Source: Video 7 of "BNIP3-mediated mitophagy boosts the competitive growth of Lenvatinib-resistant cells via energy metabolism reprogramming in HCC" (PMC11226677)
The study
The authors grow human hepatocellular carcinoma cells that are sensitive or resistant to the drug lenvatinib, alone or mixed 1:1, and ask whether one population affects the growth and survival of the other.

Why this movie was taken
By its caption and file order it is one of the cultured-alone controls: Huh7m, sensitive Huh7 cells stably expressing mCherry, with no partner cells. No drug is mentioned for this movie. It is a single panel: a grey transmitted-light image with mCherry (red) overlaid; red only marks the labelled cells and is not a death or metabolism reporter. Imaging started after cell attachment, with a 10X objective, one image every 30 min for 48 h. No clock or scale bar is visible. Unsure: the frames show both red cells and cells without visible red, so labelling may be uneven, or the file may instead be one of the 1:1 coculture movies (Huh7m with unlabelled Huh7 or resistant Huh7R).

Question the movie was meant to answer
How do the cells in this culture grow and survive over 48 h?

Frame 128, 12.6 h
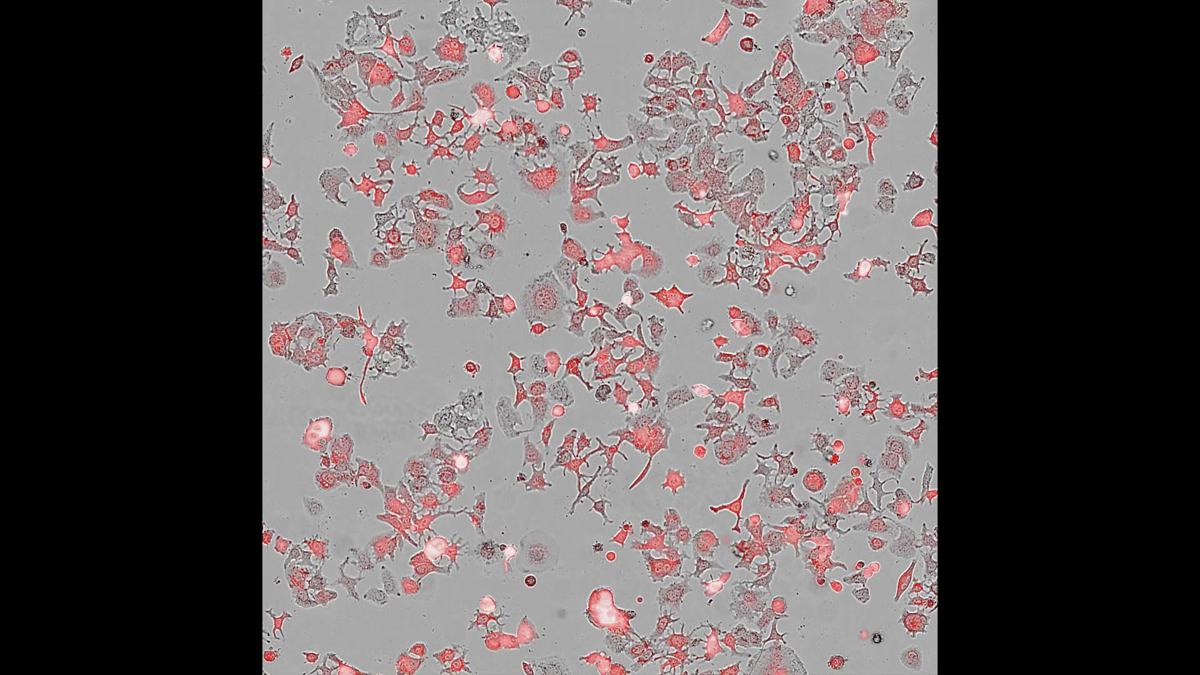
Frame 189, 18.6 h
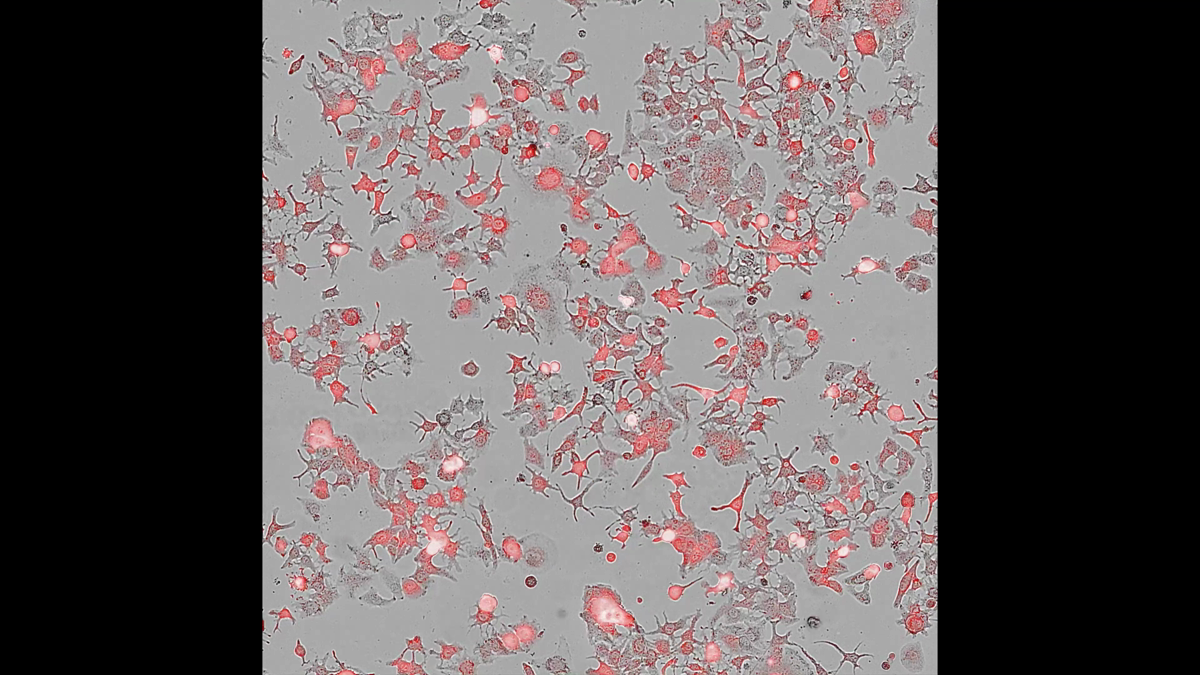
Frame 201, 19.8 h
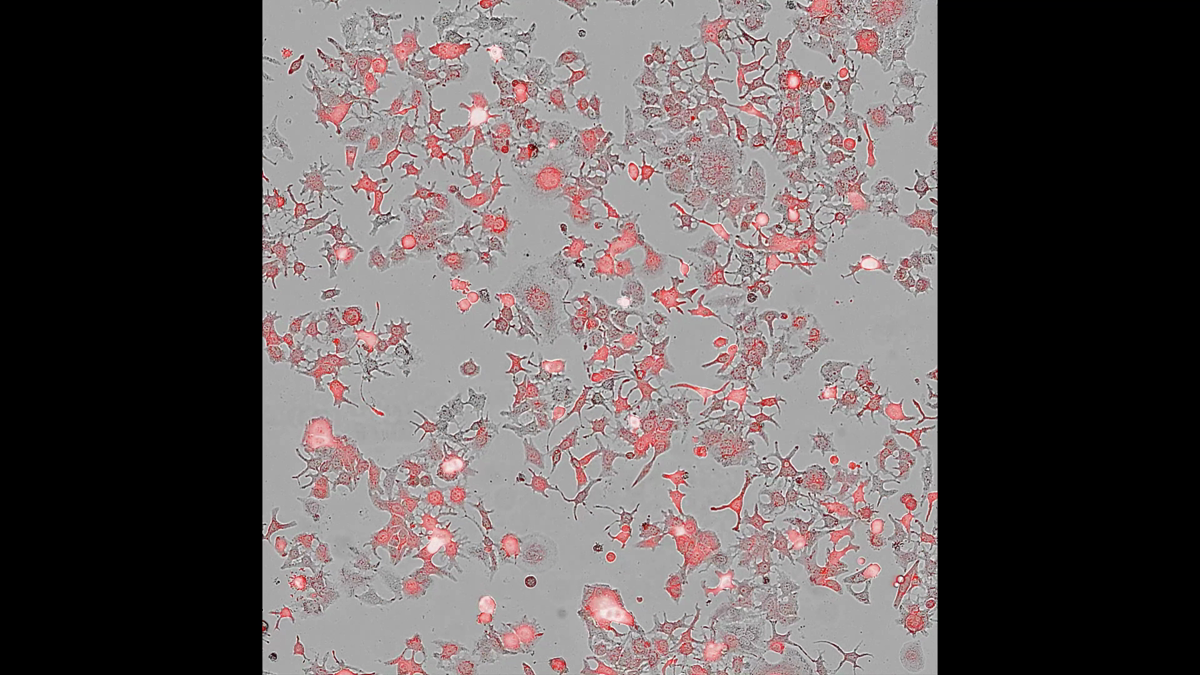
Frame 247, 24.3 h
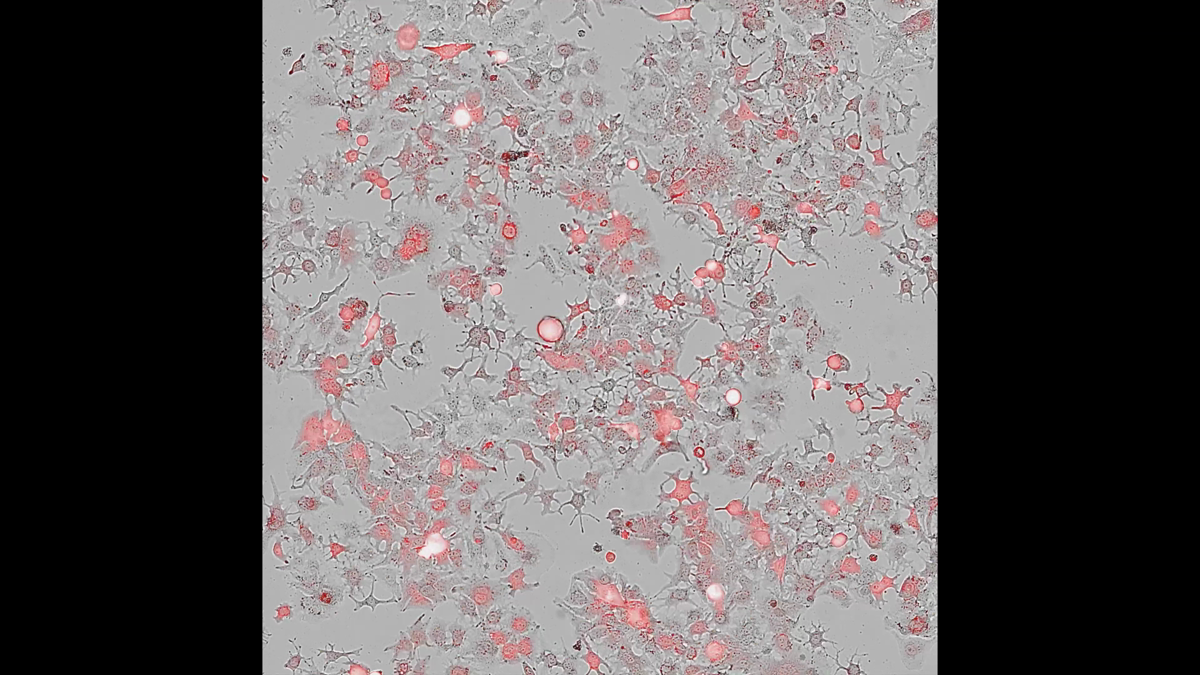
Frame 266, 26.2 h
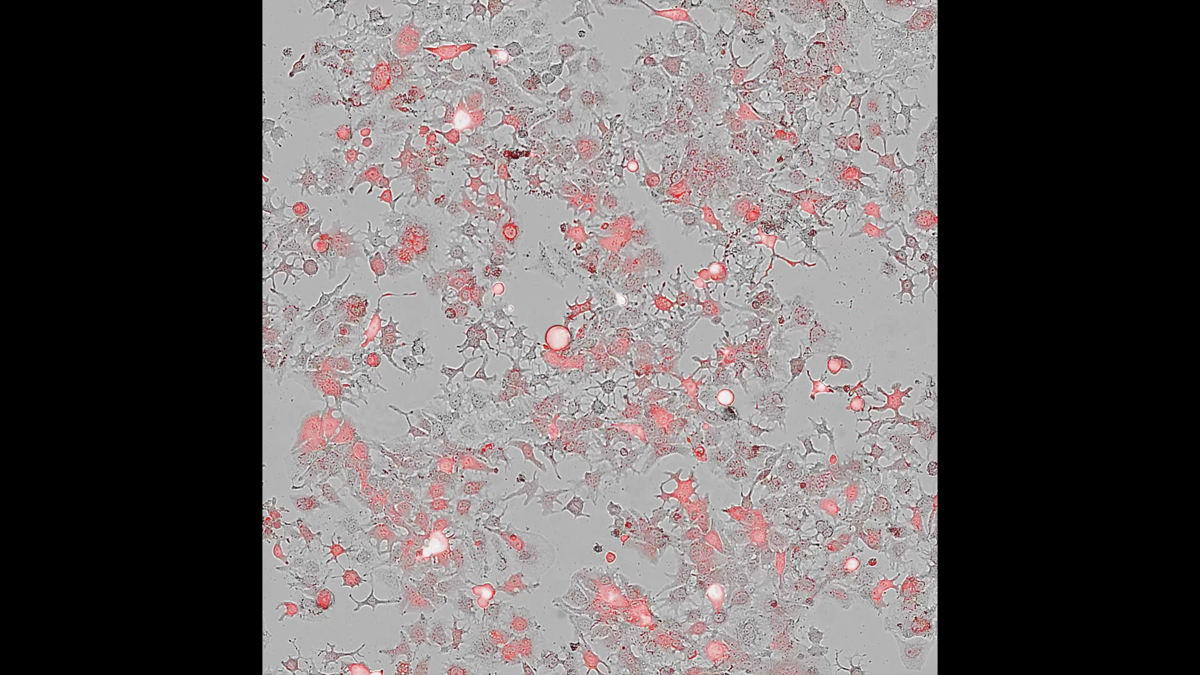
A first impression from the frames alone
One giant-cell site may go through two mitotic rounds about 28 h apart, with the lobes merging into a broad sheet between them. The frames show a broad giant that becomes a taut mCherry sphere near 9.6 h. Several smaller bodies lie there at 10.9 to 12.3 h, and a single-looking broad, reticulated sheet occupies the same place from about 15 h to 37 h. That sheet then rounds (37.8 to 38.4 h), forms a chain of lobes (39.2 h), and its internal borders fade again by 45 h. The notes treat these as separate giants, but the site relative to the island and to fixed neighbours matches. Inference: a polyploid lineage repeatedly enters multipolar mitosis, furrows, and returns to one multinucleate giant. This would be a self-renewing giant state, not a source of many small daughters, and it would give a rough inter-mitotic interval. The gap near 22 h makes 28 h a minimum. Overlapping flat daughters could imitate the merged sheet.

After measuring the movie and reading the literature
Giant cell tries to divide twice, re-merges
In an untreated liver cancer culture, one giant cell rounded up, split into about four lobes and looked like a single giant again about seven hours later, and what is probably the same giant did this again about 29 hours or more after the first time.

What could not be tested comes first. There is no nuclear or membrane label, and the movie has a break at 22 h, so shared cytoplasm and lineage identity are inferred.

A dividing cell normally rounds up, pinches in two and leaves two daughters. Here a flat giant in an untreated mCherry-Huh7 culture is a sphere at 9 h and a rosette of about four lobes around one centre at 10 h. The lobes flatten and look like separate cells. The right lobe joins the upper one at 13-14 h, then the line between upper and lower lobes goes: ridge strength about 12 until 15 h, 10 at 15.5 h, 6 from 16 h, while the border with a neighbour stays at about 8-11. By 17.5 h there is one outline. Against a simple regression, that line had first strengthened from 6 at 11 h, though in a fixed window.

The site holds one broad giant until 37 h. It contracts as one body, shows a pale cross-shaped figure at 38 h, forms four or five lobes at 39 h and looks like one sheet by 45 h. My measure did not resolve this second fading; it is by eye. The single contraction is indirect evidence that cytoplasm was shared after round one.

The break at 22 h falls at the same image in 4 of 4 movies tested, so the plate was probably interrupted. Up to about 12 h may be missing. The giant lies within 10 px, among the same neighbours, on both sides. The interval is 29 h plus that unknown pause.

Of three giants followed here, one shows two rounds. The other two lobe once each and return to one sheet; one was lost at the break. All 4 lobing events followed ended as one sheet, but they were chosen by eye and only one was measured. No full example was seen in Videos 6, 9 or 10 (0 of 3, partial look). One Video 9 giant stayed round about 7 h and respread without lobing.

Failed multipolar cytokinesis is the best explanation, at about 0.7; fusion of separated sisters remains open. A 'self-renewing giant state' is not shown.

The source text has no match for 'multinucle' or 'ploid', and Fig. 1 shows only whole fields and growth curves. The biology is largely known: chrysotile-treated multinucleate cells divide into four daughters that fuse into one. What is left is a spontaneous, probably two-round example in a hepatoma line.

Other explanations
1. Daughters separated fully, then sister cells fused (about 0.2). For: the border strengthens and lasts about 5 h, then goes within about 1 h. Against: lobes share a centre at 10 h and 39 h. Not separable from bridge regression here.
2. Separate overlapping flat daughters that only look merged (about 0.07). For: no membrane label; round 2 fading not measurable. Against: one radial texture, then one sphere and one cross-shaped figure.
3. A different giant took the site during the break (about 0.1). For: missing time up to about 12 h. Against: displacement under 10 px, same texture and neighbours.
4. Blebbing or dying cell rather than mitosis (below 0.03). Against: it respreads and persists for hours.
5. Display, focus or repeated-frame artefact (below 0.02). Both events lie far from the break; drift is below 1 px in the sampled pairs away from the break.

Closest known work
Nearest, opened: PMC4891019 (passages). Chrysotile-treated RPE-1 and LC-HK2 cells: about 20% of mitotic cells regress to one multinucleate cell after 4-16 h in cytokinesis; Fig. 3C legend: a multinucleate LC-HK2 cell divides into 4 daughters that fuse into one multinucleate cell. Same: multipolar division then re-merging, similar delay, multinucleate cells re-entering mitosis. Left as new: it is in untreated Huh7-mCherry, and probably two consecutive rounds in one lineage; I did not find that in the passages read.
PMC9957731 (passages): ovarian polyploid giant cells, multipolar endomitosis. Same: giants stay giant through mitosis. Differs: organoids; lobing and re-merging not in passages read.
PMC6721694 (passages): heat-stressed MGC-803 and MCF-7; polyploid cells from cytokinesis failure or fusion favour multipolar division. Differs: heat, other lines.
PMC13325660 (not opened; abstract only): spontaneous multipolar mitosis yields polyploid progeny.

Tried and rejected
Automated blob census of large red spheres: 1373 tracks, unusable, so no rate is given. Ridge measure on round 2: no change resolved. Sphere size growth between rounds: the second sphere's outline merges with a bright neighbour (major axis 65-71 px at most thresholds), so no ratio is claimed. Second round in the top-right giant: position lost across the 22 h break, so it neither supports nor refutes repetition.

